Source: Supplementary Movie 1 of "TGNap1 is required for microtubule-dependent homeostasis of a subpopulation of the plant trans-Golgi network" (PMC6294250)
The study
The authors study TGNap1, a protein of the plant trans-Golgi network (TGN), the sorting station where secretory and endocytic traffic meet. In Arabidopsis thaliana they combine mutants, fluorescent markers, binding assays and drugs to ask what TGNap1 does and whether the cytoskeleton matters for the TGN.

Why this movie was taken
To view TGNap1-labelled compartments and microtubules together in living cells. It is a confocal time-lapse of cotyledon (seed leaf) epidermal cells co-expressing two fusions: TGNap1-YFP (magenta), which marks TGN compartments, and CFP-Tua6 (green), a tubulin that marks microtubules. Where the colours overlap they look white. No drug treatment is mentioned. There is one merged panel, with a clock in seconds at top left and an unlabelled scale bar at top right; its length and the frame interval are not given for the movie. The first and last usable frames both read 2.12 s, so the file may repeat or loop.

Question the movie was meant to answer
How do the TGNap1-labelled compartments behave over time, and what, if any, is their spatial relationship to microtubules?

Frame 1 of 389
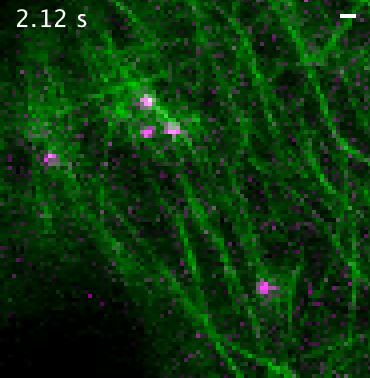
The cortex of a cotyledon epidermal cell is a thin layer of cytoplasm pressed between the plasma membrane and a large vacuole, and here it holds both parts of the system. CFP-Tua6 is built into cortical microtubules, which run as roughly aligned, occasionally crossing strands, with a haze that is probably unpolymerised tubulin and out-of-focus filaments. TGNap1-YFP marks a handful of discrete compartments, as expected for plant TGN, which exists as many small, separate, mobile bodies that sort secretory cargo and receive endocytic cargo. In plant cells generally, myosin moving on actin drives most long-range organelle travel, while cortical microtubules are better known for slowing or positioning compartments and guiding cellulose synthase delivery. Actin is unlabelled here, so its contribution cannot be seen directly.

At this moment two TGNap1 compartments sit along the same microtubule segment, their signals overlapping tubulin, while a third lies just beside it. Two others, farther away, lie in diffuse tubulin signal or near filaments without clear alignment. So association looks possible but not universal. One frame cannot separate binding from chance overlap in a crowded, thin cortex; the test is whether compartments stay on, pause at or follow microtubules as they move.

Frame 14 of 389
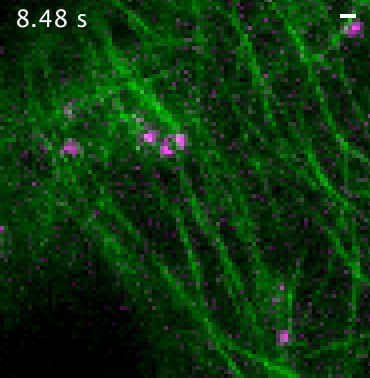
The TGNap1 compartments are moving within the cortex while most of the microtubule array holds its place, so the TGN is sliding across a nearly fixed scaffold. Of the two compartments first on the same microtubule, one is probably the body that leaves it by 4.24 s, drifts farther off by 6.36 s, then turns back beside a fainter parallel strand. The other stays near the bright microtubule's lower end, where three compartments gather by 8.48 s without visibly fusing. With 2.12 s between views, identities within this cluster are tentative.

The isolated compartment covers about three and a half scale-bar lengths in uneven steps, ending near the tip of a short microtubule. Contacts therefore look transient, and proximity does not require travel along tubulin. Myosin on actin could supply the force, with microtubules briefly catching or slowing compartments, but nothing here shows it. The brighter, more continuous microtubule could reflect bundling, growth or focus.

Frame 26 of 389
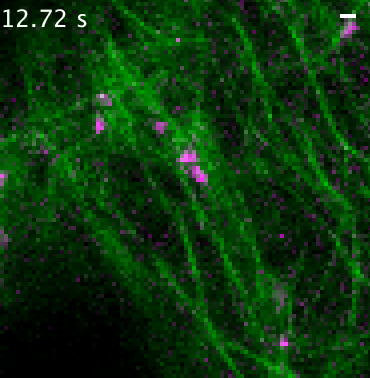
The TGNap1 compartments show two behaviours side by side, some travelling and some nearly parked. From the cluster at the bright microtubule's end, bodies draw together by 10.60 s. By 12.72 s two lie in tandem farther along the line toward the next microtubule segment, and a third sits behind them beside the strand. Separate bodies are still resolved, which argues for crowding rather than lasting fusion, though who is who remains tentative. This is the best evidence so far for movement along the microtubule axis, but actin running in parallel could give the same path.

Meanwhile two compartments to the side move toward the fainter parallel strand. The upper one covers nearly two scale-bar lengths, then slows close to it; the lower keeps moving with no clear track beneath it. The isolated compartment stays by its short microtubule's tip, and another remains at an oblique strand, consistent with pausing or tethering at microtubules, though two intervals are too few to exclude chance.

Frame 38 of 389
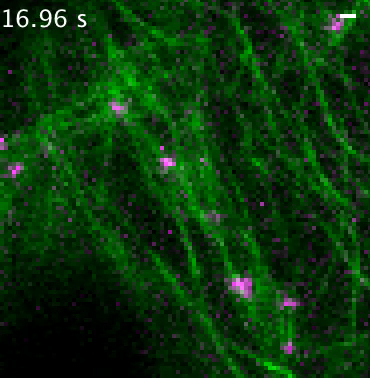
The TGN is now moving as a loose procession along one line of the cortex. The two tandem compartments appear by 14.84 s as one elongated body beside the microtubule, and a matching bright body lies farther along the same strand at 16.96 s. If this is one unit, its steps of roughly three, then nearly five scale-bar lengths suggest speeding up. A fainter compartment trails, and another, probably from the upper pair beside the parallel strand, now follows the same axis. The pair is no longer resolved, so fusion is possible, but close packing or motion blur would look the same.

This strengthens the case for travel along the microtubule axis, though not for tubulin as the motor track. If the bar is about 1 µm, the speed is around 1.5 to 2.3 µm/s, within the 1–9 µm/s reported for myosin-receptor puncta in tobacco leaf cells, where such puncta run along actin (PMC8514473), so parallel actin remains the likelier drive. Meanwhile the compartments by the short microtubule tip and at the oblique strand barely move, so contact with microtubules can accompany either transit or parking.

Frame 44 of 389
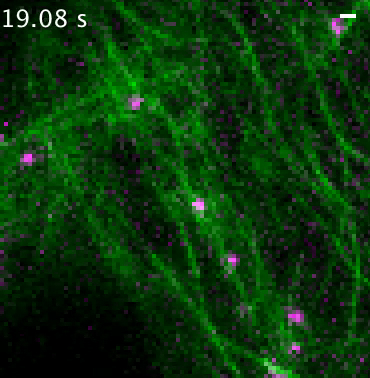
The TGNap1 compartments keep moving one behind another along the same line of cortex, so this route outlasts any single passenger. Two followers each advance about three scale-bar lengths by 19.08 s, staying on or beside the microtubule strand; the formerly faint one is now brighter, probably because it has risen into focus. Similar steps by separate bodies suggest a shared track or a common cytoplasmic stream, and unlabelled actin beside the microtubules could supply either.

The large leading body is gone from its place. New TGNap1 signal overlaps the bright microtubule farther ahead, and a weak spot remains just beyond the old position. The leader may have run on, or the packed pair may have separated, which would argue against lasting fusion, but 2.12 s is too long to decide.

Elsewhere, compartments near the short microtubule shift by a scale-bar length or less, and the one at the oblique strand barely moves. Transit and near-parking still coexist over a largely persistent array.

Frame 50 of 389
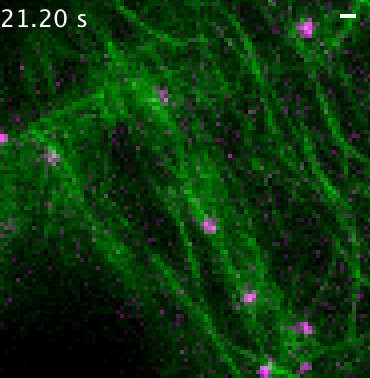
The TGN procession is still running along the same microtubule-lined route, but its members no longer keep pace. By 21.20 s the rear follower has advanced about one and a half scale-bar lengths and the one ahead about two and a half, both less than in the previous interval, so the gap between them widens. A uniform cytoplasmic stream would carry neighbours together, so unequal steps fit better with separate motor engagement, or with brief drag from microtubules or other cortical contacts.

Parking also proves reversible. The compartment that had barely moved at the oblique strand is now nearly two lengths away, and the one near the short microtubule's tip has probably moved more than one length past it, into a patch without a clear strand beside the adjoining filament. Elsewhere a compartment steps about one and a half lengths onto a strand it had been beside. These bodies head in different directions over a largely stable array, so microtubule contact looks temporary. Actin–myosin remains the probable but unseen drive, and identities rest on nearest positions across 2.12 s.

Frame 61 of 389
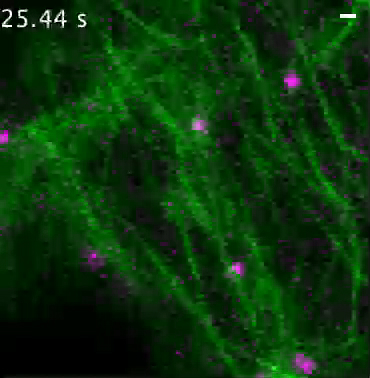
The TGNap1 compartments now show that travel does not need a visible microtubule beneath them. The upper compartment near the crossing strands moves about one and a half scale-bar lengths, then more than two, ending in the gap between two filaments. Another drifts off the bright strand it had overlapped and continues beside it, slowing from about two lengths per interval to just over one. The procession's rear member advances steadily along its strand, about one and a half then nearly two lengths. If these tracks are right, bodies on and off microtubules move at similar speeds, which fits a shared actin–myosin drive, though actin remains unseen.

The compartment ahead has gone from its place by 23.32 s; it may have joined the bodies farther along or left the thin focal plane. By 25.44 s a compartment appears at the margin of the labelled cortex, origin unclear. One far-side compartment, next to a microtubule junction, barely moves throughout, consistent with tethering but not proof of it.

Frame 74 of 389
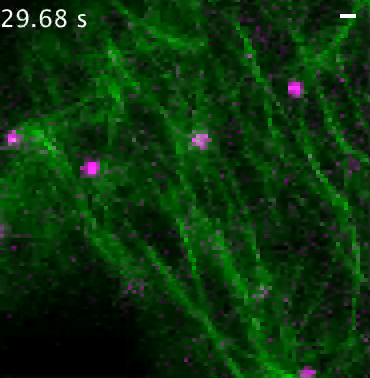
The TGN has shifted from widespread travel to mostly parking, with one clear exception. By 27.56 s a bright TGNap1 compartment overlaps the oblique microtubule strand near the labelled cortex's margin, and by 29.68 s it has moved about one and a half scale-bar lengths sideways into the tubulin-poor gap. It leaves across the strand rather than along it, so tubulin was probably not its track. It may be the marginal body seen at 25.44 s, now gone, but that would need a run of about five lengths in one interval; arrival from another depth is as likely.

The upper compartment near the crossing strands, which had been moving fast, now creeps by about a third of a length per interval between filaments, so slowing does not need a visible microtubule either. Actin detachment or an unseen membrane contact could explain it. A lower compartment beside a central strand holds still until 27.56 s, then is replaced by faint signal two lengths onward, so it may have restarted or left focus.

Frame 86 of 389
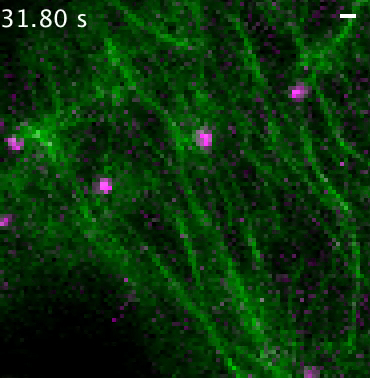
The TGN stays mostly parked, and the same compartment remains the exception. The TGNap1 body that left the oblique strand advances about 1.4 scale-bar lengths by 31.80 s, roughly its previous pace. It now heads more nearly parallel to that strand, yet stays in the tubulin-poor gap beside it. Sustained motion with no visible microtubule beneath it again favours an unseen track, probably actin, which may run alongside the microtubules here.

The other resolved compartments shift by about half a length or less. The one by the crossing strands still creeps, the one at the far-side microtubule junction moves slightly, and the central one holds its place more than a length from the nearest clear strand while its TGNap1 signal brightens, probably through a focus change. Parking therefore occurs both near and away from visible microtubules. That a neighbour keeps moving argues against a cell-wide stop and for local control, such as motor engagement or tethering. The faint lower body is no longer distinct, so its suggested restart remains unproven.

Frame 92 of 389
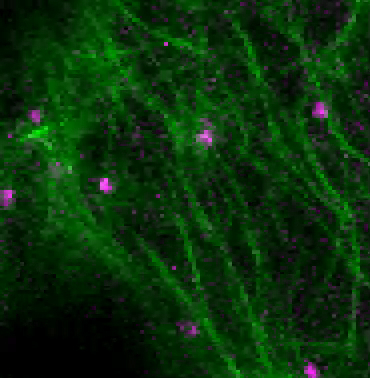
The TGN is moving again in patches, and its movers and parkers have changed places. The TGNap1 body that left the oblique strand and kept travelling has now stopped in the tubulin-poor gap, shifting under a fifth of a scale-bar length per interval, and the central compartment also stays put. Neither lies on a clear strand, so halting needs no visible microtubule.

Meanwhile two others speed up. The one by the upper crossing strands shifts only about half a length by 33.92 s, then about one and a half in the next step, converging on a microtubule until it sits against it. The one at the tip of the short, bright microtubule shows the same slow-then-fast pattern, but swings round to the filament's flank rather than following it. Comparable steps end on tubulin in one case and beside it in the other, as expected if an unseen track, probably actin, sets the path and microtubules are met along the way.

Two dimmer bodies appear by 33.92 s, probably rising into focus. One moves under a length beside a long strand; the other is lost, with only faint signal about three lengths off, too weak to link.

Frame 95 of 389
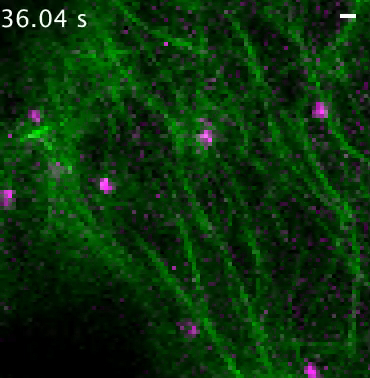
The TGN and microtubules show no new behaviour here, because the view is still the single time point at 36.04 s. Every TGNap1 compartment and strand keeps its place and only pixel-level noise differs, so this stillness cannot be counted as further parking or as evidence for tethering.

The held view does give a clear census of contacts. Of the seven distinct compartments, the one near the upper crossing strands sits against a microtubule. Two others, by the short bright microtubule and beside the long lower strand, lie about a scale-bar length from their nearest filament. The rest are in diffuse tubulin signal or gaps without a clear strand beneath them. At this instant, then, close microtubule contact is the minority state, as expected if contacts are brief. Fine or out-of-focus microtubules could still be missed, and only the next acquired time point can show which compartments stay put.

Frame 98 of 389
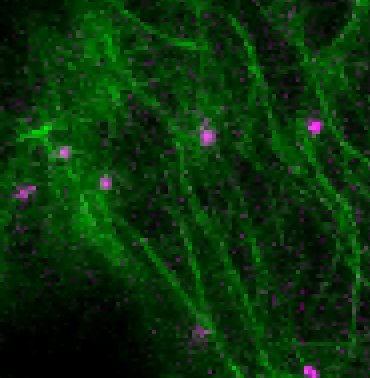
The TGN trades microtubule contacts here: one compartment leaves a strand while another arrives. The clock is missing, but the parked compartments match those at 36.04 s, so this is probably the next time point, 2.12 s later. The TGNap1 body that had just converged on the strand near the upper crossing moves about one scale-bar length off it, into the gap between filaments, so that contact lasted only briefly. The dim lower body shifts just over half a length onto the edge of its long strand, as expected if microtubules are met in passing.

Near the short bright microtubule, the flanking compartment is gone and a bright one lies about three lengths away, past the filament. It may have crossed over, but the faint body already nearby could instead have moved about a length and risen into focus. A neighbour advances about one length. Three others barely move, away from clear strands, so parking still does not require a visible microtubule.

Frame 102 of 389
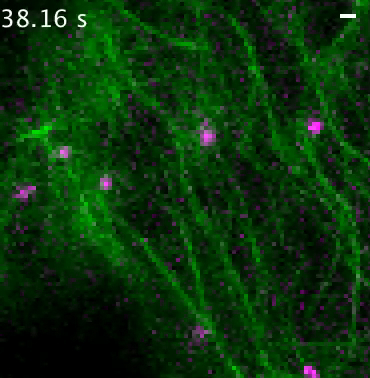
The TGN shows no new behaviour here, because this is still the same time point: the clock now reads 38.16 s, confirming the earlier inference that the last change took 2.12 s. Every TGNap1 compartment and microtubule keeps its place, so this stillness cannot count as parking or tethering.

The held view still shows how varied the contacts are at one instant. The dim lower compartment touches the edge of its long strand, while the one near the upper crossing strands sits about a scale-bar length from the nearest filament it recently met. The central compartment lies in diffuse tubulin signal with no clear strand through it; that overlap could come from unpolymerised tubulin or out-of-focus microtubules, so it is not evidence of binding. Whether the lower compartment stays on its strand or passes over it can only be judged at the next acquired time point.

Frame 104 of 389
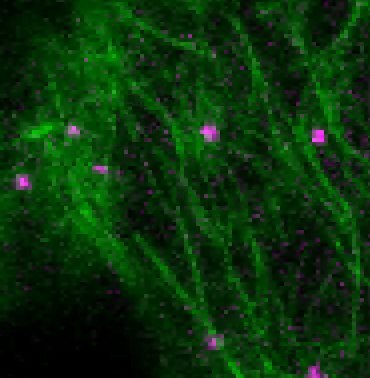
The TGN now shows a microtubule contact that lasts while the compartment moves. The dim lower TGNap1 body, last at the edge of its long strand, advances about one scale-bar length, mostly along the strand's axis, and now overlaps it. The clock is absent, but this is probably the next time point, 40.28 s. So it neither parked nor crossed straight over. It could be following tubulin or actin lying beside it, and one step cannot tell which.

Near the short bright microtubule, three compartments shift the same general way by about 1.5, 1 and 0.6 lengths, while that filament holds its place, so this is not drift of the whole view. Shared direction with unequal steps suggests parallel tracks or uneven local streaming. None follows a clear strand; the fastest ends about a length beyond the filament's tip.

The compartment near the upper crossing strands moves about half a length but stays in the gap, and the central one barely moves, so behaviour remains locally varied.

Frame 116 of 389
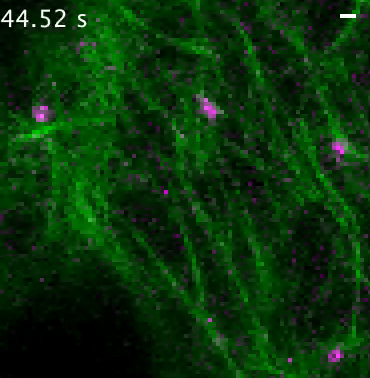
The TGN shows a regional, co-directed movement here. By 42.40 s two compartments near the short microtubule continue the way they were already going, by about 1.7 and 1 scale-bar lengths, and the long-parked central TGNap1 compartment sets off the same way by about one length, while the microtubules hold still. Shared direction with unequal steps suggests parallel tracks, probably actin, or uneven local streaming. The central one then slows to half a length by 44.52 s, elongating without a clear strand beneath it; stretching under a motor, motion during the scan or two close bodies could explain that shape.

Near the upper crossing strands, a compartment returns from the gap to a microtubule by 42.40 s, then slows from 0.9 to 0.6 length per interval while overlapping it. The dim lower body stays within about half a length on its strand and fades there. Both fit brief microtubule capture or drag, but the central one also slows without a visible filament, so contact is not shown to be the cause.

By 44.52 s a bright compartment flanks the short microtubule, while three previously nearby have gone; its origin is uncertain. That filament appears longer by more than a scale-bar length, probably too fast for growth if the bar is about 1 µm, so a focus change is likelier.

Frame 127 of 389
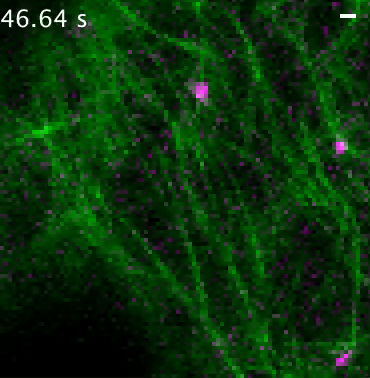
The TGN compartment by the upper crossing strands has now almost stopped on its microtubule. Its steps shrink from about 0.9 to 0.6 and then to roughly 0.1 scale-bar length per interval while TGNap1 and tubulin still overlap, which strengthens the case for capture or drag, though loss of actin-based drive would look the same.

The central compartment instead keeps going, covering just over one length and becoming compact again near the leading end of its former elongated shape. That fits brief stretching or scan-time motion; two bodies are less favoured but not excluded. It now overlaps a faint strand, so whether it pauses there is a useful test. The far-side compartment shifts about half a length and elongates near the end of a curved microtubule.

The compartment flanking the short microtubule is gone, either out of focus or carried out of view. That filament's extra length has also faded within 2.12 s, supporting a focus change over growth.

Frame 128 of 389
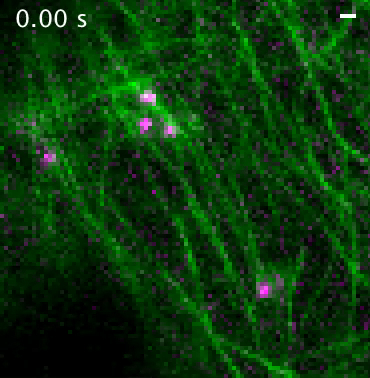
The TGN has not rearranged in one step here: the clock returns from 46.64 s to 0.00 s, so the recording has restarted. The jump from three distinct TGNap1 compartments to five says nothing about movement, fusion or division, and the question of whether the central compartment would pause on its faint strand stays unanswered.

Read in true order, the two ends of the recording do help. At 0.00 s two compartments overlap one bright microtubule segment with a third just beside it, so the clustering first described is already present at the clock's zero. By 46.64 s that segment and its cluster are no longer distinct, and a branch off the long lower strand has also gone. The lower strand itself and the curved far-side strand are still recognisable. The array is therefore fairly stable between successive views but changes locally over about 47 s, through microtubule turnover, release from a bundle or a focus shift. The contact sites may therefore be temporary too.

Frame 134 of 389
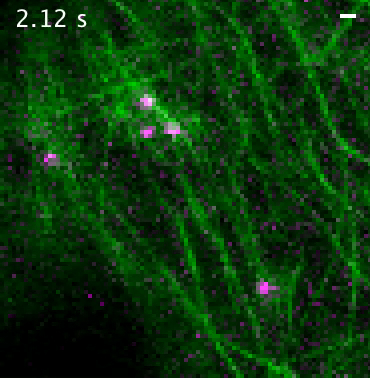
The TGN begins the recording mostly parked. This is the one step not seen in the first pass, which opened at 2.12 s. The two TGNap1 compartments on the bright microtubule segment stay on it, each shifting by about a quarter of a scale-bar length, close to the limit of what these pixels resolve. Their overlap therefore persists across two consecutive views, which makes a chance crossing by a fast-moving body less likely and fits brief capture or drag. By the earlier tracking, one of them probably leaves by 4.24 s, so any hold would be short.

The neighbour beside the strand moves most, about half a length, and stays off it. That fits weaker restraint, but the two outlying compartments shift even less, under a fifth of a length. One lies at the edge of a strand; the other, earlier called isolated, sits a short way from the short microtubule, with no clear strand beneath it. Low actin–myosin drive could explain all of this parking, with microtubule contact incidental. The isolated one's faint companion is no longer distinct, through close packing or loss of focus; fusion is not shown.

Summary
In this cotyledon epidermal cell, the TGN consists of small, separate TGNap1-labelled compartments moving through a thin cortex over a microtubule array that stays largely in place. At 0.00–2.12 s two compartments overlap one microtubule segment. One probably leaves by 4.24 s, and others gather near the segment's end by 8.48 s. From about 12.72 to 21.20 s several compartments travel one behind another along a microtubule-lined route, in unequal steps. Most then park by 27.56–31.80 s, while one leaves a strand sideways, continues through a tubulin-poor gap and halts there by 33.92 s. Movement resumes locally: by 36.04 s some compartments speed up, and at 40.28–42.40 s several neighbours advance the same way. Near the upper crossing strands, a compartment meets a microtubule at 36.04 s, leaves by 38.16 s, returns by 42.40 s and almost stops by 46.64 s; the recording then repeats. In plant cells generally, organelle movement depends on actin and myosin (PMC8514473), and that probably applies here, with microtubules as temporary contact sites. Actin is unlabelled, identities across 2.12 s steps are inferred, and some appearances and losses are probably focus changes.

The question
The movie answers this partly. TGNap1 compartments clearly alternate between fast travel and near-parking, and their relationship to microtubules is partial and changeable. Some overlap a strand (frames 1 and 134), move along a microtubule-lined route (frames 26–50) or slow on a strand (frames 116–127). Others cross off strands or travel and park where none is visible (frames 61–86), and in the held view at 36.04 s only one of seven touches a microtubule closely. So visible microtubule contact is not required for movement or parking. Over the whole recording, about 44% of compartment positions lie within half a scale-bar length of a strand mapped from the neighbouring time points, against about 32% for shifted positions, and about half of the larger steps run within 30° of the local strand, against a third for random directions. That is a modest, borderline bias toward microtubules, but closer overlap does not clearly exceed chance. Other work shows that TGNap1 binds microtubules through its first 182 residues (PMC10567756), which makes real contact plausible. The movie alone cannot separate binding from a shared cortical route, because it has one cell, coarse timing, no actin marker and no drug or mutant comparison.

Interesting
First, successive compartments use one route but with unequal steps (14.84–21.20 s). This could mean a persistent track, probably actin beside the microtubule, with individual motor engagement. Confidence is moderate for the shared route and low for its nature. Faster three-marker imaging with actin, plus latrunculin B or myosin XI mutants, would test it.

Second, a compartment returns to a microtubule and slows from about 0.9 to 0.1 scale-bar lengths per interval (40.28–46.64 s). Microtubules might capture or brake the TGN. Confidence is low, since others slow or stop without visible strands. Dwell times on and off microtubules in many cells, with oryzalin treatment and tgnap1 mutants carrying another TGN marker, would test it.

Third, compartments crowd at a microtubule's end (8.48–12.72 s), and two then appear as one elongated body (14.84 s). This could be a site of contact or exchange, or merely queuing. Confidence in fusion is low. Faster, higher-resolution volumes and photoconverting one member would show whether content mixes.

